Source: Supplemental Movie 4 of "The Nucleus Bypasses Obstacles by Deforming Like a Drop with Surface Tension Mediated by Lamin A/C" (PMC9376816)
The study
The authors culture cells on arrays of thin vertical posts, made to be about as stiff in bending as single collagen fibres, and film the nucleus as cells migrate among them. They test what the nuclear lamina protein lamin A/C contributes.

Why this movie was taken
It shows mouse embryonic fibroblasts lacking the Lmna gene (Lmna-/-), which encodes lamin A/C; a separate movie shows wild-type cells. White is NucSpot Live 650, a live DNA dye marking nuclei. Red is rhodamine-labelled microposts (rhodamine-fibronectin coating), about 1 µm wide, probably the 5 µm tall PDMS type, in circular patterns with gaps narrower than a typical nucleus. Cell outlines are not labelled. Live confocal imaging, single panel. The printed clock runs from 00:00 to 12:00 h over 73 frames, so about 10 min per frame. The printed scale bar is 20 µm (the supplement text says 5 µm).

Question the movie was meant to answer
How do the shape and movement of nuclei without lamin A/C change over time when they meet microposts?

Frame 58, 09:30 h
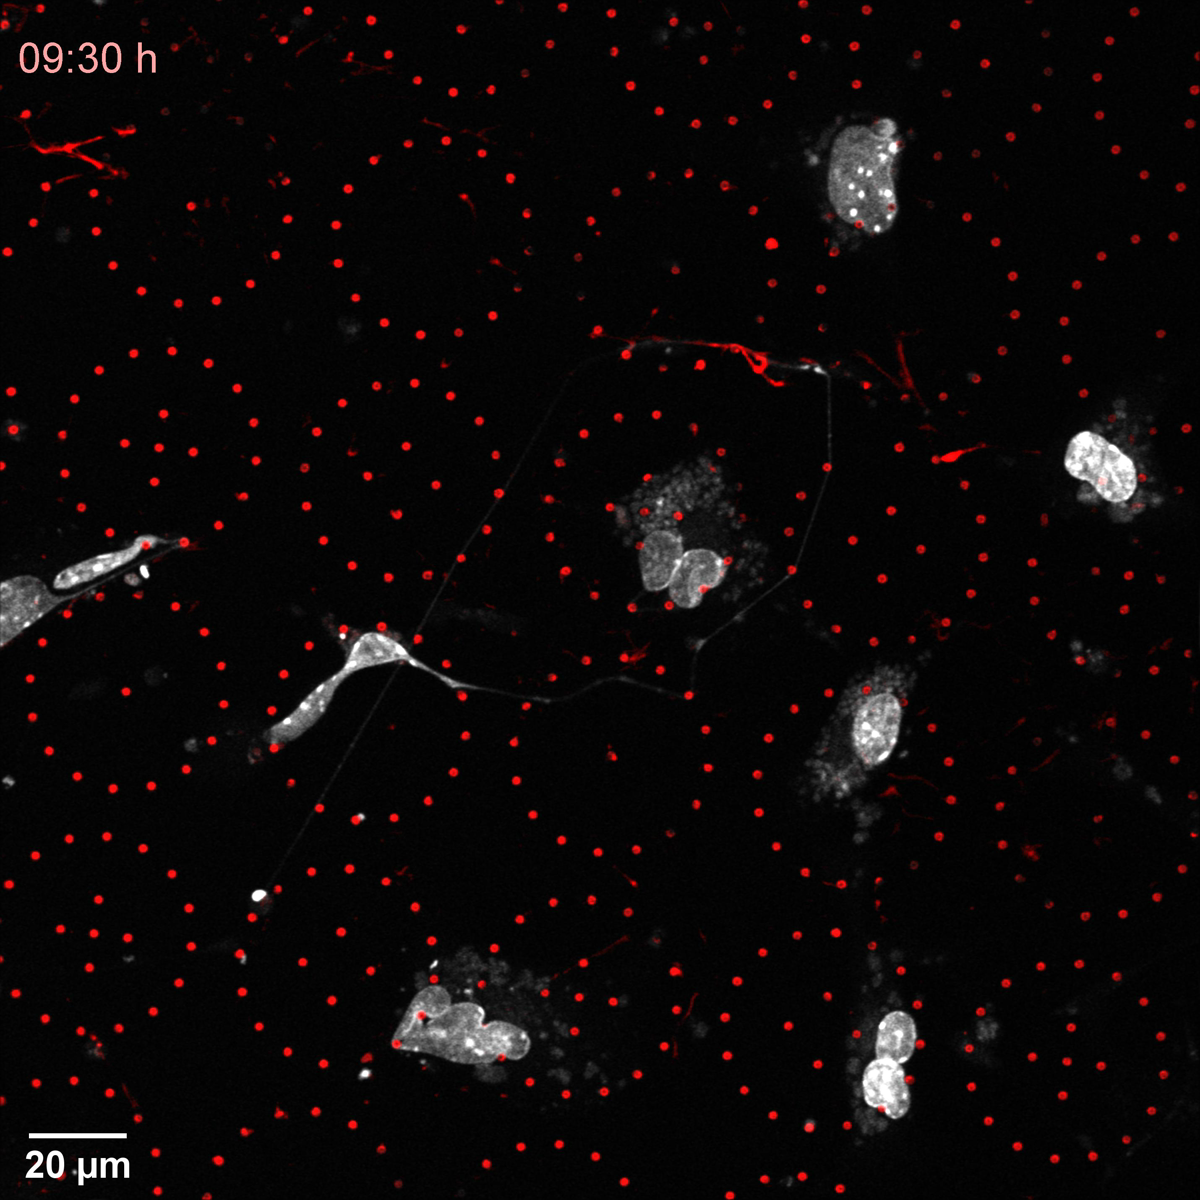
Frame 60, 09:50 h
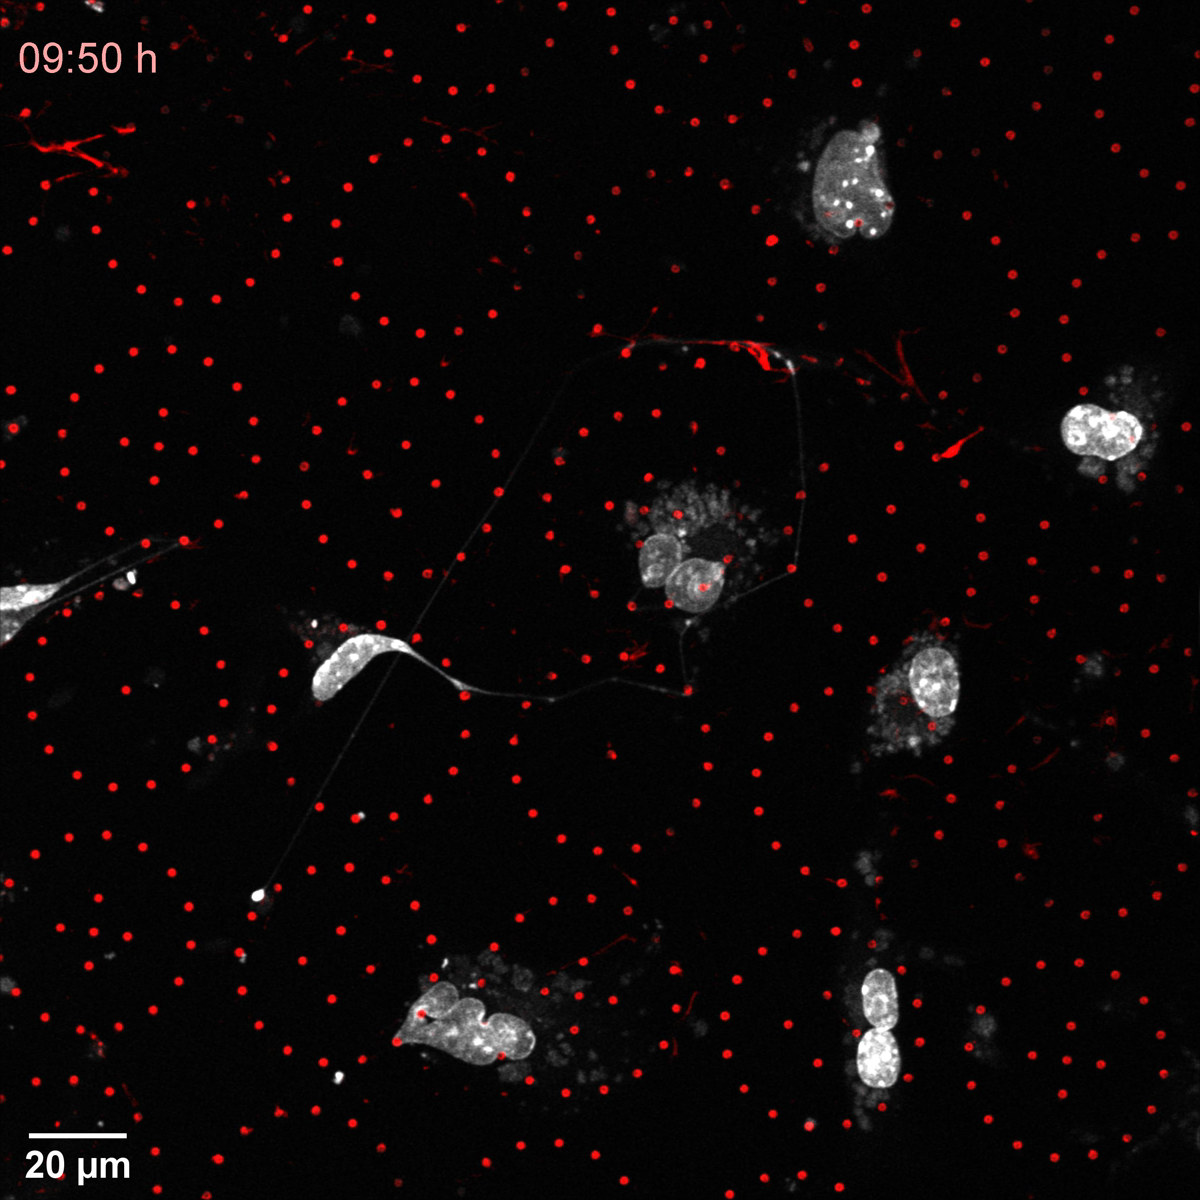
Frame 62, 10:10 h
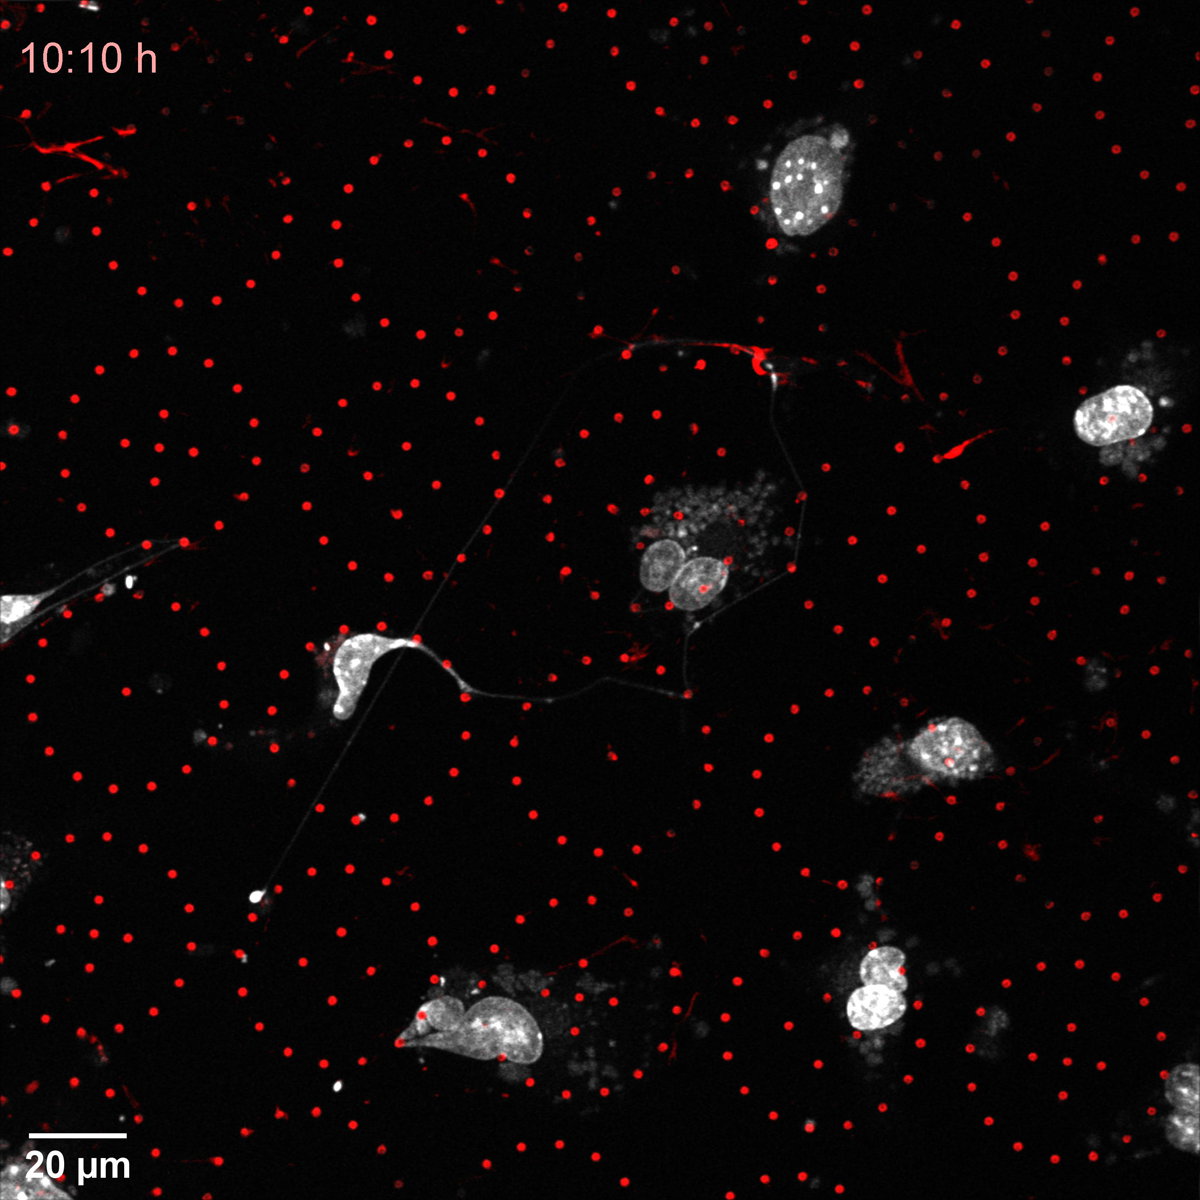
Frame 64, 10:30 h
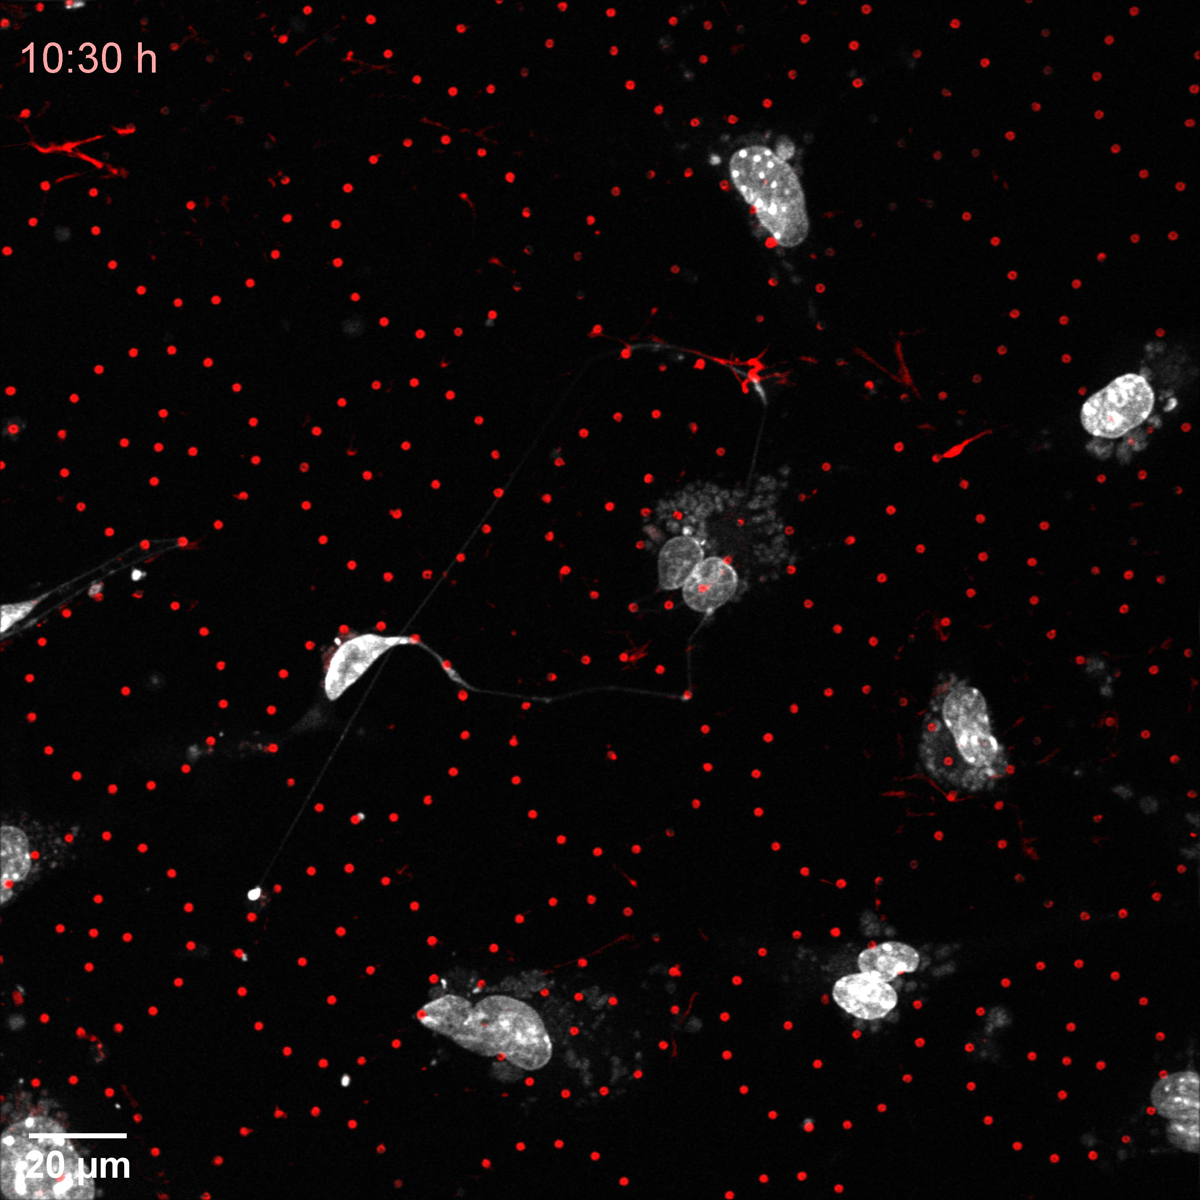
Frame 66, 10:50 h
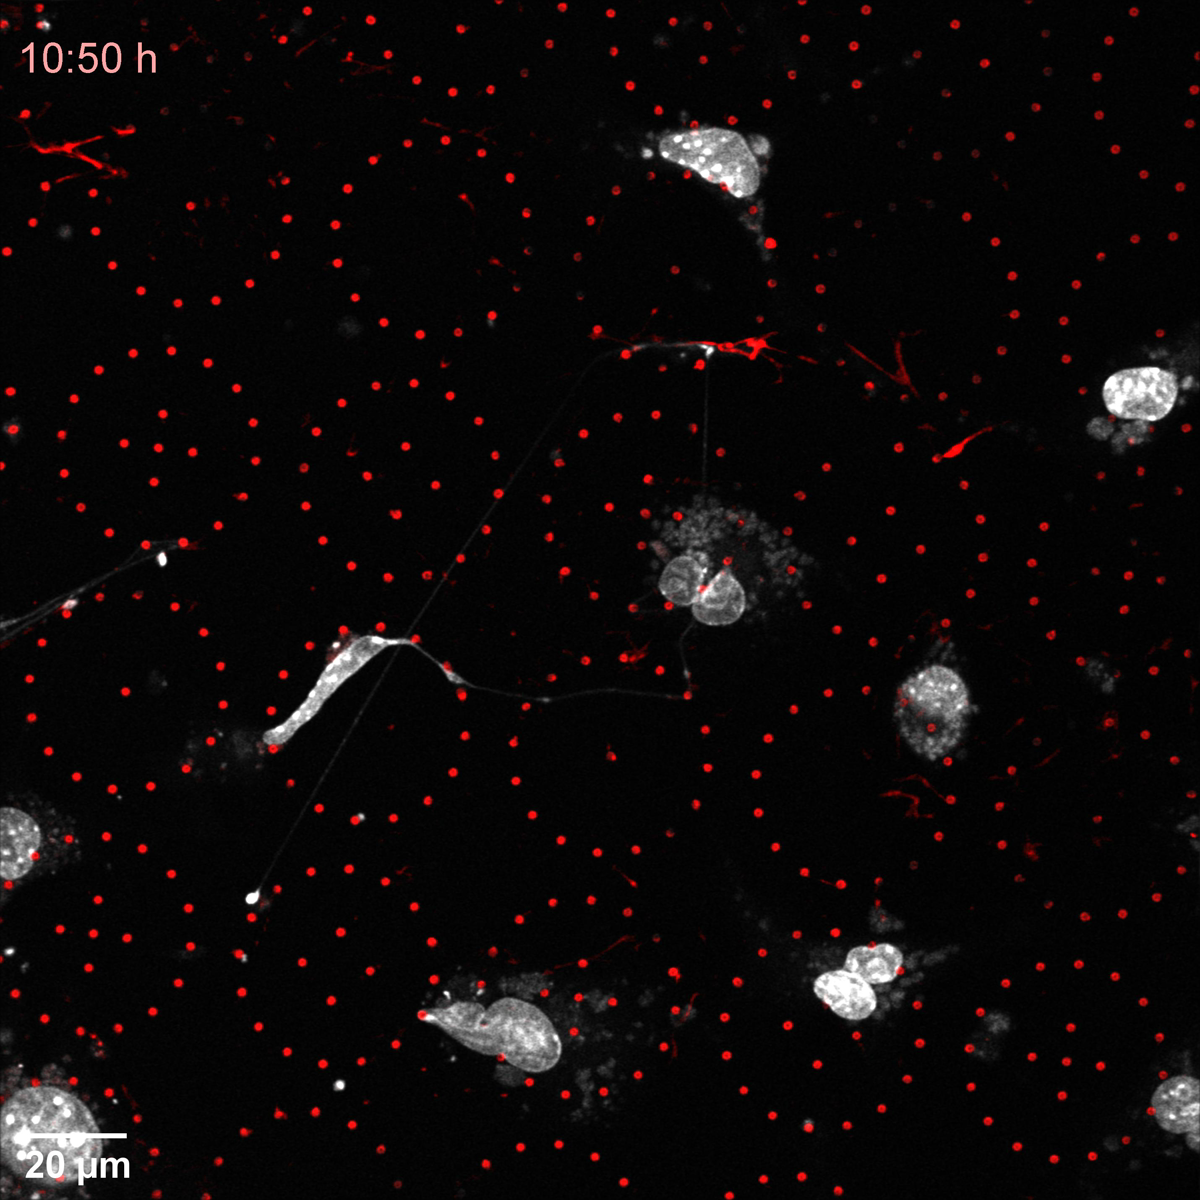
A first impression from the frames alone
A second DNA-positive thread forms on camera from a snagged nuclear lobe. Seen: the left nucleus is caught for hours and draws out a thin fold. As its limbs withdraw at about 09:30-09:50 it leaves a faint strand reaching back to the post region, still present at 12:00 with bright spots near its end. No division is seen in this cell. Inference: post capture alone can start a thread, so the 300 µm thread need not be a mitotic chromatin bridge. It also suggests threads recur in this population. The thread's origin was left open in the notes.

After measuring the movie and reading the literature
Snagged nucleus pulled into a DNA-dye-stained loop
In one mouse cell lacking lamin A/C, a nucleus caught on thin posts pulled its lobes away and left a hairpin of thin strands stained by a DNA dye, which stayed hooked on a post for more than two hours, until filming ended.

Two limits come first. The strand has one label, a DNA dye that also marks cytoplasmic granules, so its DNA content and membrane are untested. The full event is seen once, in 1 of 4 nuclei followed closely.

A nucleus lacking lamin A/C is caught on thin posts for hours and leaves a loop behind. From about frames 27-36 the left nucleus is folded into two lobes with posts in the cleft. The fold thins until, by frame 57, a fine line joins the last post to the lower lobe. Between frames 58 and 59 the upper lobe recoils about 17 µm, leaving a second fine line along its path. The result is a hairpin whose limbs end on two lobes of one nucleus. The limbs come together, the end leaves the outer post between frames 68 and 69, and it is held at the next post when filming ends. The joined strand mostly carries the signal of two limbs (131-140 against 109-142 summed), but frame 66 reads only 70.

The first reader's observation is right and understated, with one error: the bright spots near the end are separate bodies present beside this cell earlier.

Threads or tethers are drawn from posts in 3 of the 4 nuclei. The right nucleus pulls a tether to a bead held at a post, released by frame 42. The central migrating nucleus adds thread from a post in frames 36-50. Post capture can therefore make threads in this field without a division being seen. It does not show how the older 300 µm thread began, because that is there in frame 1, although its end lies beside a post.

The wild-type movie shows round, dented nuclei and no such thread in the frames viewed. A doubled strand should have been detected, but a single limb would often be missed. One field per genotype gives no rate and cannot assign the cause to lamin loss. Post movement does not establish tension.

Smoothness and continuity with the lobes favour drawn-out nucleus over retraction fibre; a membrane tube with little DNA is not excluded. The source paper reports entanglement, and its Figure 6A pictures a fixed, Hoechst-stained nucleus with a V-shaped thread bent at a post. So the structure is already in print. What remains new is its time course: recoil, joining, slip and persistence, not described in the passages read. Chromatin stalks in interphase are known from another cause. Two likely precedents, Earle 2020 and Jung 2013, were not read. I rate it a modest new case of a known kind.

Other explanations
1. Retraction fibre or dye-stained cytoplasm (about 12%). For: cytoplasm shows granular dye signal in both genotypes. Against: the limbs are smooth, run into nuclear lobes and replace nuclear material between frames. Test needed: histone and plasma-membrane labels; cannot be run here.
2. Nuclear-membrane tube with little DNA (about 20%, a sub-case of drawn-out nucleus). For: peak only about a tenth of the nucleus. Against: thin objects give low confocal signal anyway; a similar thread is Hoechst-stained in Fig 6A. Not excluded.
3. Mitotic chromatin bridge (about 2% for this strand). Against: both limbs end on one nucleus and form on camera; no division in the frames viewed.
4. Pre-existing thread or neighbour's trail (about 2%). Against: no upper strand there before the lobe left.
5. Display, focus or duplicate-frame artefact (under 1%): present in 15 consecutive frames, no duplicates; typical post scatter about 0.23 px.

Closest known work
Nearest opened: PMC9376816 (source; passages and Fig 6). Same: Lmna-/- nuclei entangled on these posts and a static, Hoechst-stained V-shaped thread at a post. Left as new: the time course in one nucleus, i.e. lobe recoil leaving a second limb, joining of limbs, slip from one post to the next, and persistence for over 2 h.
PMC3206950 (opened, passages): interphase chromatin stalks between nucleus and micronucleus; driven by cytoplasmic blebs, not obstacles.
PMC7529418 (review; opened, passages): protrusions and ruptures when lamins are reduced; no obstacle-held loop in the passages read.
Not readable or not opened: PMC7102937 (Earle 2020, Lmna-mutant muscle; tried, unavailable), PMC10812902 (Dickinson and Lele review; tried, unavailable), PMC3666708 (Jung 2013, chromatin retention in migrating neurons; not opened), PMC9443471 and PMC12910434 (search entries only). Earle and Jung are leads from memory and could make this less new.

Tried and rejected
Post recoil as a tension gauge: post A steps 1.1 px on release, but 5.6% of 393 posts step more; post A was at its unloaded x in frames 58-60, and post B's mean step was only 0.66 px, with a larger shift in frame 73 alone. Not used. Ridge length as a genotype count: main 357-1707 px in frame 10 and most later frames, up to 1750 px; WT 0-164 px; but the detector also marks granular cytoplasm, and background differs (3-4 versus 15-16), so no rate is claimed. Gaussian fits near bright bodies or lobes failed in several frames, and slope was chosen per frame by the highest peak, which adds error. Bright spots as remains of the lobe: rejected. First ridge script failed on a version error. Systematic following of every nucleus was not done.

